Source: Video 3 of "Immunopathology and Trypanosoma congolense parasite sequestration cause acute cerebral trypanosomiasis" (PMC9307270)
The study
The authors infect C57BL/6J mice with one of two T. congolense strains (1/148 or IL3000), image blood vessels in several organs of living, anaesthetised mice, and count parasites in the vessels, both attached to the wall and free.

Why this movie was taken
It accompanies the counts of total parasites per organ. It shows brain microvessels at day 6 after infection with strain 1/148, by spinning-disc intravital microscopy. The mouse was not perfused (blood not washed out) and flow was not blocked. 70 kDa FITC-Dextran fills the space inside vessels; red blood cells and parasite bodies are seen by contrast against it. Hoechst stains DNA of host cells and parasites (nucleus and kinetoplast). Parasites are not fluorescent themselves. The caption gives no colours; purple-to-yellow is probably FITC-Dextran and cyan probably Hoechst. The printed clock runs 00:00 to 00:19, probably seconds (the methods give 20 s recordings at 20 frames per second). Scale bar length not stated.

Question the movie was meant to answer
What is present inside brain microvessels at this stage of infection, how much of it, and does it move or stay in place?

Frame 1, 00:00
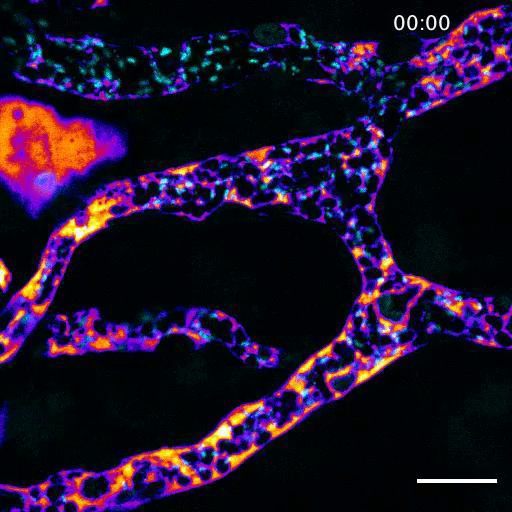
Blood normally runs through the mouse cortex's capillaries at about 1 mm/s and through its venules at about 2.4 mm/s (PMC10362155), while a tight endothelium keeps large molecules in the plasma. *T. congolense* lives inside blood vessels, and in cultured microvessels it binds endothelium through its flagellum (PMC11865532). The movie asks how many parasites these vessels hold at day 6, and whether they travel with the blood or stay put. Most of these vessels are several red cells wide, so they are more like venules or arterioles than capillaries.

The lumen is already crowded. FITC-Dextran plasma is squeezed into thin seams and pockets between dye-excluding bodies: the rounder ones are mostly red cells, and the narrow ones are probably parasites. Mouse red cells lack nuclei, so the many small Hoechst spots between them most likely mark parasite nuclei and kinetoplasts. They are about twice as dense in the uppermost vessel as in the middle one, suggesting a packed mass of parasites where little plasma remains. The few large, faintly Hoechst-positive bodies, at the branch point and in the lower vessel, are probably leukocytes. Bulging endothelial nuclei, or a post of vessel wall at the fork, could look similar.

Most tissue between the vessels is dark, but a large dextran-filled patch lies just outside them, so dye may have escaped there. Cell outlines are crisp rather than streaked, hinting at slow or stalled flow, but one frame cannot establish that or separate attached parasites from free ones.

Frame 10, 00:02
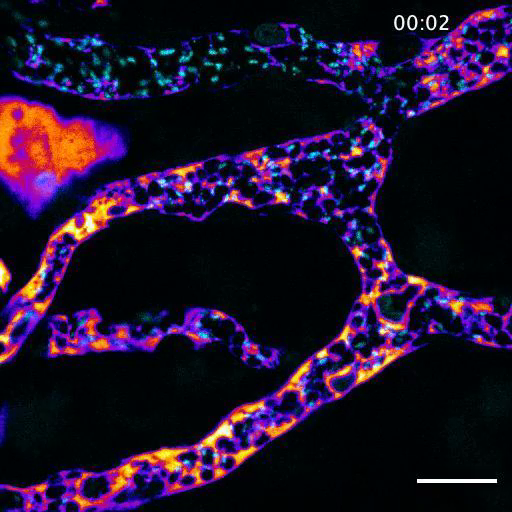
Blood in these vessels is barely advancing, although the experimenters did not block flow. At normal speed every cell would have left the field within a second or so. Instead, the probable leukocytes at the branch point and in the lower vessel hold their places, many of the plasma pockets between cells persist, and no vessel shows a clear shared shift of its contents. This strengthens the earlier hint of stalled flow, but does not show whether parasites cause it.

Within this near-static column, cells still jostle. In the middle vessel and its connecting branch, red cells shift slightly, and plasma gaps close and reopen beside them. In the uppermost vessel, about four in five small Hoechst spots can be found again each second within a fraction of a red-cell width, so probable parasites shuffle in place. Parasites beating their flagella, some perhaps anchored, could produce this stirring; weak pressure pulses could add to it.

The large dextran-filled patch beside the vessels is unchanged and contains a rounded Hoechst-positive body. Neighbouring vessels are packed with cells, so a stretch of vessel holding plasma alone is unlikely. A pool of dextran outside the vessels, with a tissue cell in it, fits better, although a large dye-laden phagocyte is possible.

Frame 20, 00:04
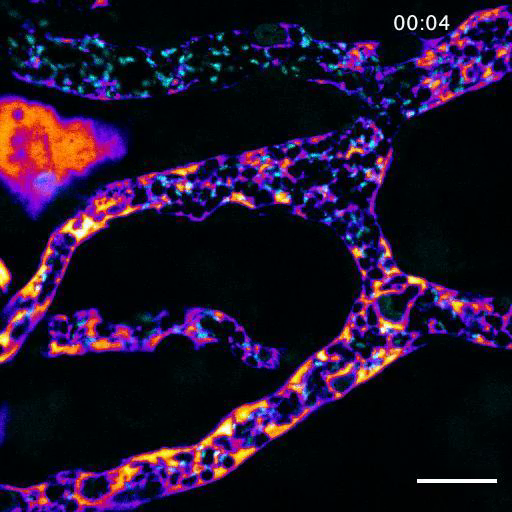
The blood is still being stirred without being carried away. The probable leukocytes at the branch point and in the lower vessel have not moved, and neither has a large, faintly Hoechst-positive body on the wall of the uppermost vessel, perhaps an endothelial nucleus or an adherent leukocyte.

Around these fixed cells, red cells and probable parasites nudge past one another over less than about a cell width. Beside the branch-point leukocyte, plasma pockets shrink as dye-excluding cells fill them. In the middle vessel, plasma gaps in the core reshape while two pockets against the wall persist, so the wall layer is the quieter part there. Most Hoechst spots of the uppermost vessel can still be recognised from one second to the next, and their number stays about the same, so these probable parasites move within the mass rather than leaving it.

Thermal motion is too weak to shift red cells this far in two seconds, so something is pushing them. Flagellar beating remains the likely source, though a slow trickle of plasma or pressure pulses could contribute. Attachment of individual parasites cannot yet be shown.

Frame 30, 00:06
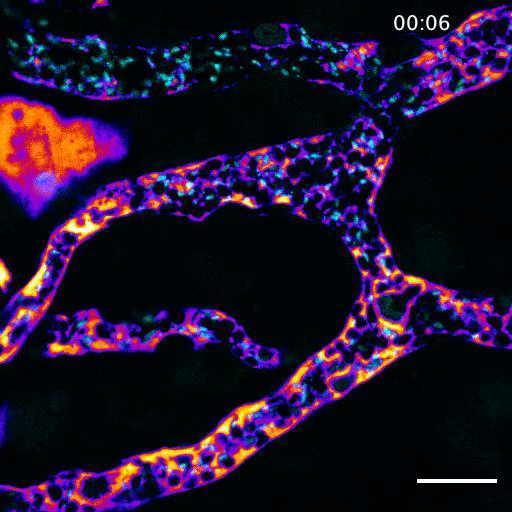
The branch point is partly filled by one lodged body, and blood shifts around it rather than clearing it. The probable leukocyte there keeps its position and angular outline, filling much of the junction, while the smaller cells squeezed above it change arrangement. Narrow dye-excluding bodies occupy the gap between it and the wall; they could be red cells deformed by the tight space or parasites. A lodged leukocyte would raise resistance to flow, but slow flow would also let one settle, so cause and effect stay open. The body spans more than two red cells, large for a leukocyte, so a post of vessel wall at the fork is another possibility.

In the connecting branch and the wide end of the middle vessel, red cells and Hoechst spots take up new positions, while the two plasma pockets on the middle vessel's wall persist. The uppermost vessel remains crowded with Hoechst spots.

The cells in each vessel move without a clear common direction, which favours local stirring over drift of the whole column. Flagellar beating itself is far too fast to be resolved in images renewed only once per second.

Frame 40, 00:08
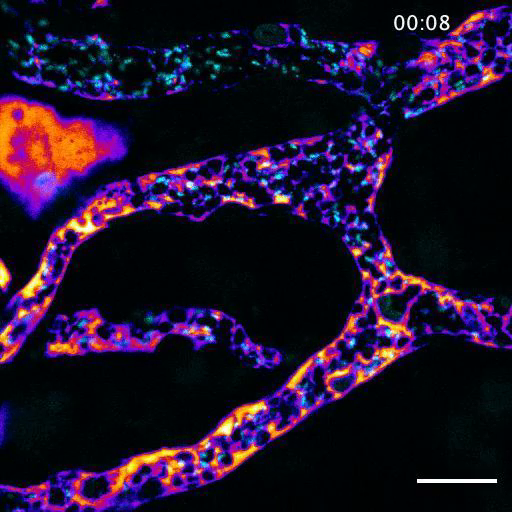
The lower vessel now shows how blood rearranges around cells that stay fixed. The probable leukocyte against its wall keeps its position and its cap of plasma, and a large dye-excluding body farther along the vessel also stays put. Meanwhile the red cells and plasma gaps between them change pattern, as does the cluster just below the branch point, where more small Hoechst spots come into view. The leukocytes are therefore probably adherent or wedged, while the red cells remain loose enough to be pushed. Much of the plasma layer along one wall persists.

Near the wall-bound leukocyte, an elongated Hoechst signal stays in almost the same place while plasma beside it is reshaped, blurring by the end. It is a candidate for a parasite held in place, probably by its flagellum, but crowding could also trap it, and no contact with endothelium is resolved.

The uppermost vessel remains as densely filled with Hoechst spots as before, so no clearance is visible there.

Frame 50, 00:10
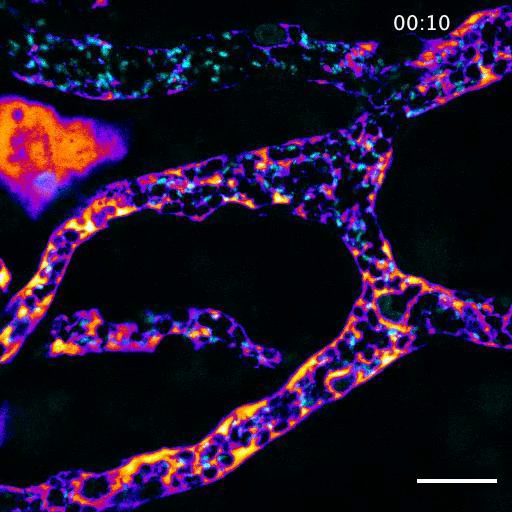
The packed cells in the wide end of the middle vessel are rearranging without the blood clearing. A patch of the core that already held little plasma loses its last faint seams, with small Hoechst spots around its edge. Probable parasites and red cells may have closed together there and squeezed plasma aside, although cells entering the thin optical section would look the same.

The two plasma pockets beside the wavy inner wall barely change, so cells pushed through the core are not mixing that layer. In the connecting branch, Hoechst spots bunch near the entrance while plasma opens along the opposite wall, which fits local displacement better than steady transit.

The branch-point leukocyte stays lodged, but the plasma beneath it thins as neighbouring cells shift or it deforms slightly. In the uppermost vessel, one bunch of Hoechst spots against the wall becomes denser while the total number of spots hardly changes, so probable parasites are probably drawing together there. Crowding therefore persists alongside movement, and this interval adds no clear evidence of flagellar attachment.

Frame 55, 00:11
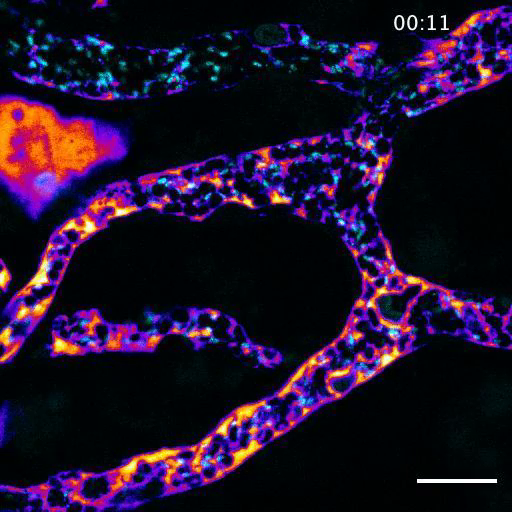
The blood keeps exchanging cells locally while its larger clusters stay where they are. In the connecting branch, the plasma pocket that had opened along the outer wall has narrowed to a thin lining as dye-excluding cells fill in beside it, so that opening was a brief displacement. Closer to the middle vessel, the Hoechst spots bunched at the branch entrance remain there, though their arrangement changes. Neighbouring red cells can therefore shift while probable parasites linger, perhaps anchored, perhaps only wedged among other cells.

The plasma-poor patch in the wide core of the middle vessel also persists, with a plasma pocket enlarging at its lower edge. It may be a loosely cohesive group of cells.

In the uppermost vessel, several bunches of Hoechst spots can be recognised in nearly the same places, with only small changes within them. This suggests that many probable parasites are confined, but wall attachment is still unresolved. The leukocytes have not moved.

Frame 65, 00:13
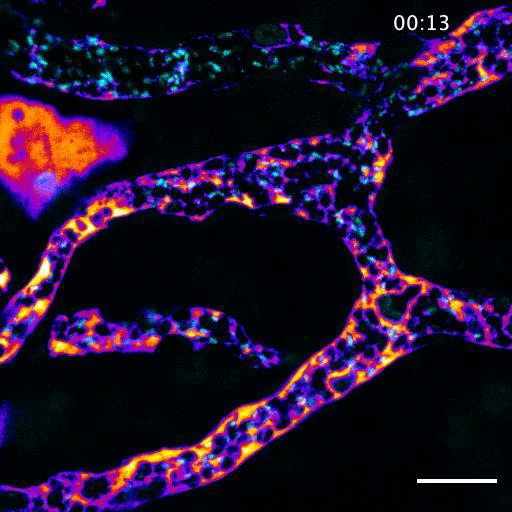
Blood is still held in place as a column whose cells shift by less than about their own width, and this also holds where few probable parasites are visible. The curved, narrow arm of the middle vessel has the sparsest Hoechst spots of the connected vessels, yet its red cells stay in nearly the same order. Flow there may be halted by an obstruction elsewhere, or by low driving pressure, rather than by parasites packed locally. One red cell in that arm now stands across what was a broad plasma pocket, so loose cells can still be pushed into free space.

Elsewhere the shuffling is stronger. The connecting branch and the thin end of the short, tapering segment change most, although Hoechst spots remain clustered at the branch's entrance while plasma around them is remodelled. The plasma-poor core of the middle vessel persists, but its lower edge has opened into seams around rounded cells, which weakens the idea of one cohesive clump.

In the uppermost vessel, the main bunches stay in place and tighten as nearby Hoechst spots draw together, while the total number of spots hardly changes. Confinement of probable parasites is better supported, but flagellar anchoring is not resolved.

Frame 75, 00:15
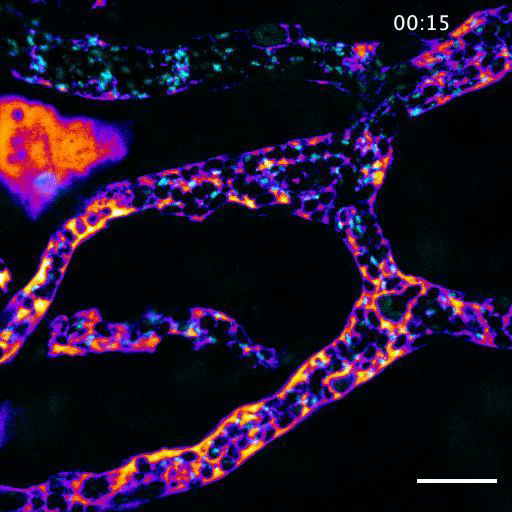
The blood remains held in place, but local rearrangement now reaches the wall layer. In the middle vessel, one of the two long-lasting plasma pockets narrows and tilts as dye-excluding cells are outlined more clearly beside it, so that layer is slow to exchange rather than fixed. The short, tapering segment also reshuffles its plasma gaps near the bend.

At the connecting branch's entrance, plasma now rims the persistent Hoechst cluster, giving it a rounded outline. It may be a knot of parasites, but a single leukocyte with a lobed nucleus, such as a neutrophil, would also fit, so these spots should not be counted as parasites with confidence.

In the lower vessel, a finely mottled plasma patch replaces clearer red-cell outlines, while the wall-bound leukocyte stays put. Thin parasites moving among the cells could produce that texture, but rapid cell displacement could too. The uppermost vessel's main bunches persist and are tighter than in the first seconds, one now forming a band across the lumen. Probable parasites are gathering there from nearby, again without resolved attachment.

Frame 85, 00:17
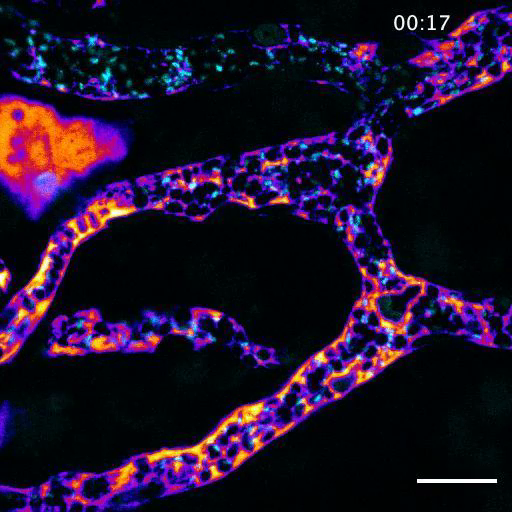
Red cells in the stalled blood are turning as well as shifting. In the curved arm of the middle vessel, two bodies that looked rounded or oval in the plasma at 00:15 lengthen step by step, second by second, into narrow bars across the lumen, as discs seen edge-on would. They can be followed in nearly the same place, so tilting is more likely than replacement by other cells. Weak local shear or pushing by neighbours could turn them without carrying them away.

In the wide part of that vessel, the plasma-poor core persists while the tilted wall pocket flattens against the endothelium beneath a dye-excluding body, so the wall layer is still being reshaped. The lower vessel's mottled patch has already broken up into darker gaps with Hoechst spots, so that texture was brief and not a stable parasite cluster.

At the connecting branch's entrance, Hoechst spots remain but shift relative to one another. This slightly favours several parasites over one lobed nucleus. The lodged leukocytes and the uppermost vessel's main bunches stay put; flagellar anchoring is still unresolved.

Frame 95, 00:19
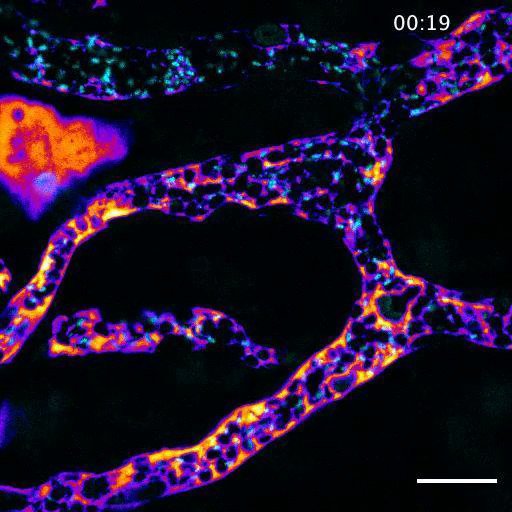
The blood ends the recording as it began: crowded, almost stationary and still being stirred. In the curved arm of the middle vessel, the narrow bars give way to rounder outlines in nearly the same place, passing through intermediate shapes, so the red cells there are probably tilting back rather than being exchanged.

At the connecting branch's entrance, the plasma rim around the Hoechst cluster breaks up and smears along the inner wall while the spots remain close by. The rounded outline was therefore temporary, further favouring several parasites over one leukocyte, without excluding a leukocyte that deforms.

The lodged leukocytes hold their places, and the uppermost vessel keeps its main bunches of Hoechst spots, the band across its lumen now slightly looser. Probable parasites thus remain abundant and largely confined for 19 seconds, moving locally. With so little flow to carry free cells away, however, staying put does not demonstrate flagellar anchoring; nor does the movie show whether parasites caused the stall.

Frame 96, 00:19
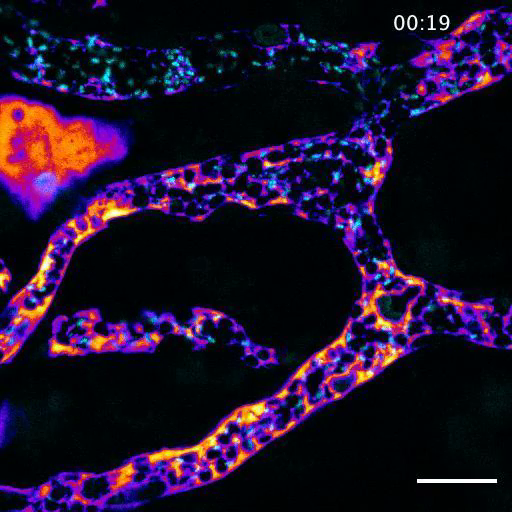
The blood shows no further change. Every red cell outline, plasma seam and Hoechst spot is exactly where it was, at the same clock time. Blood that had been stirring every second would not freeze this completely, so this is the final image repeated, and it adds no evidence for stalled flow or parasite attachment.

The large dextran-filled patch beside the vessels has also kept its shape throughout. It spans roughly nine red-cell diameters before leaving the field, probably some 50 µm or more, which is large for a single macrophage and again fits dextran pooled outside the vessels. When that dye escaped, and whether infection or surgery let it out, cannot be told from these 19 seconds.

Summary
Blood in mouse cortical microvessels normally moves at one to a few millimetres per second (PMC10362155). Here, from 00:00 to 00:19, it stayed as a crowded, almost stalled column in vessels mostly several red cells wide, with FITC-Dextran plasma squeezed into seams and wall pockets. Probable leukocytes at the branch point and on the lower vessel's wall never moved. Around them, red cells and plasma gaps shifted each second by less than about a cell width, without appreciable net transport in any vessel. Wall pockets exchanged more slowly, with one tilting at 00:15. Two red cells in the curved arm turned step by step to edge-on by 00:17 and were rounder again by 00:19.

Small Hoechst spots, probably parasite nuclei and kinetoplasts, were densest in the plasma-poor uppermost vessel. About four in five could be found again there each second, and they gathered into tighter bunches, most strongly around 00:16. Flagellar beating probably drives some of the stirring: in another infected brain vessel of this study, imaged with flow blocked, cells and parasites also shuffle locally. Trickling plasma or pressure pulses could contribute. Neither beating nor anchoring was resolved, and the cause of the stall is unknown.

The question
The movie answers this partly. The vessels contain red cells, a few probable leukocytes and abundant small Hoechst spots, most likely from *T. congolense*; 00:00, 00:11 and 00:19 show this best. Roughly 150 to 185 spots are detectable in the section at any moment, about twice as dense in the uppermost vessel as in the middle one. That is not a parasite count, because each parasite carries at least two DNA bodies, faint kinetoplasts may be missed, and some spots could belong to leukocytes.

On movement, the evidence is clearer: comparing 00:00, 00:06 and 00:19, leukocytes stay fixed while red cells and spots shift locally, with little net transport. Because flow is nearly stalled, free parasites would also remain, so the movie cannot separate attached from free ones.

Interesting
1. Probable parasites in the uppermost vessel become more bunched, mainly between 00:08 and 00:16, while the number of spots hardly changes. They therefore seem to gather from nearby rather than arrive with flow. They may adhere to one another, gather at anchoring sites, or be pushed together by red cells; drift through the optical section could contribute. Confidence is moderate for the bunching and low for its cause. Fluorescent parasites, tracked through fast z-stacks for minutes, would test this.

2. Blood barely flows although nobody blocked it, yet another brain vessel from this study, at the same day and with the same strain, still flows fast enough to smear its cells into streaks. The stall is therefore local or differs between animals. Parasites, leukocyte plugging, low perfusion pressure, anaesthesia or the preparation could be responsible; the sparsely infected curved arm is stalled too, so parasites packed at that spot are not required. Stasis might also favour attachment: this strain binds cultured brain endothelium best at low shear (PMC11865532). Confidence is high for near-stasis and low for cause. Uninfected controls, blood pressure readings, upstream imaging and leukocyte labelling or depletion could separate these.

3. The uppermost vessel contains much less dextran than its neighbours, while a static dextran patch lies outside the vessels. Dense cell packing could exclude plasma from the vessel, stasis before dye injection could have kept dye out, or the section could be shallow. The patch is probably escaped dye, since the vessels around it are full of cells, but a dye-laden phagocyte is possible. Confidence is moderate for both observations and low for their explanations. A second dextran given later, with z-stacks, a red-cell label and an endothelial label, would test this.

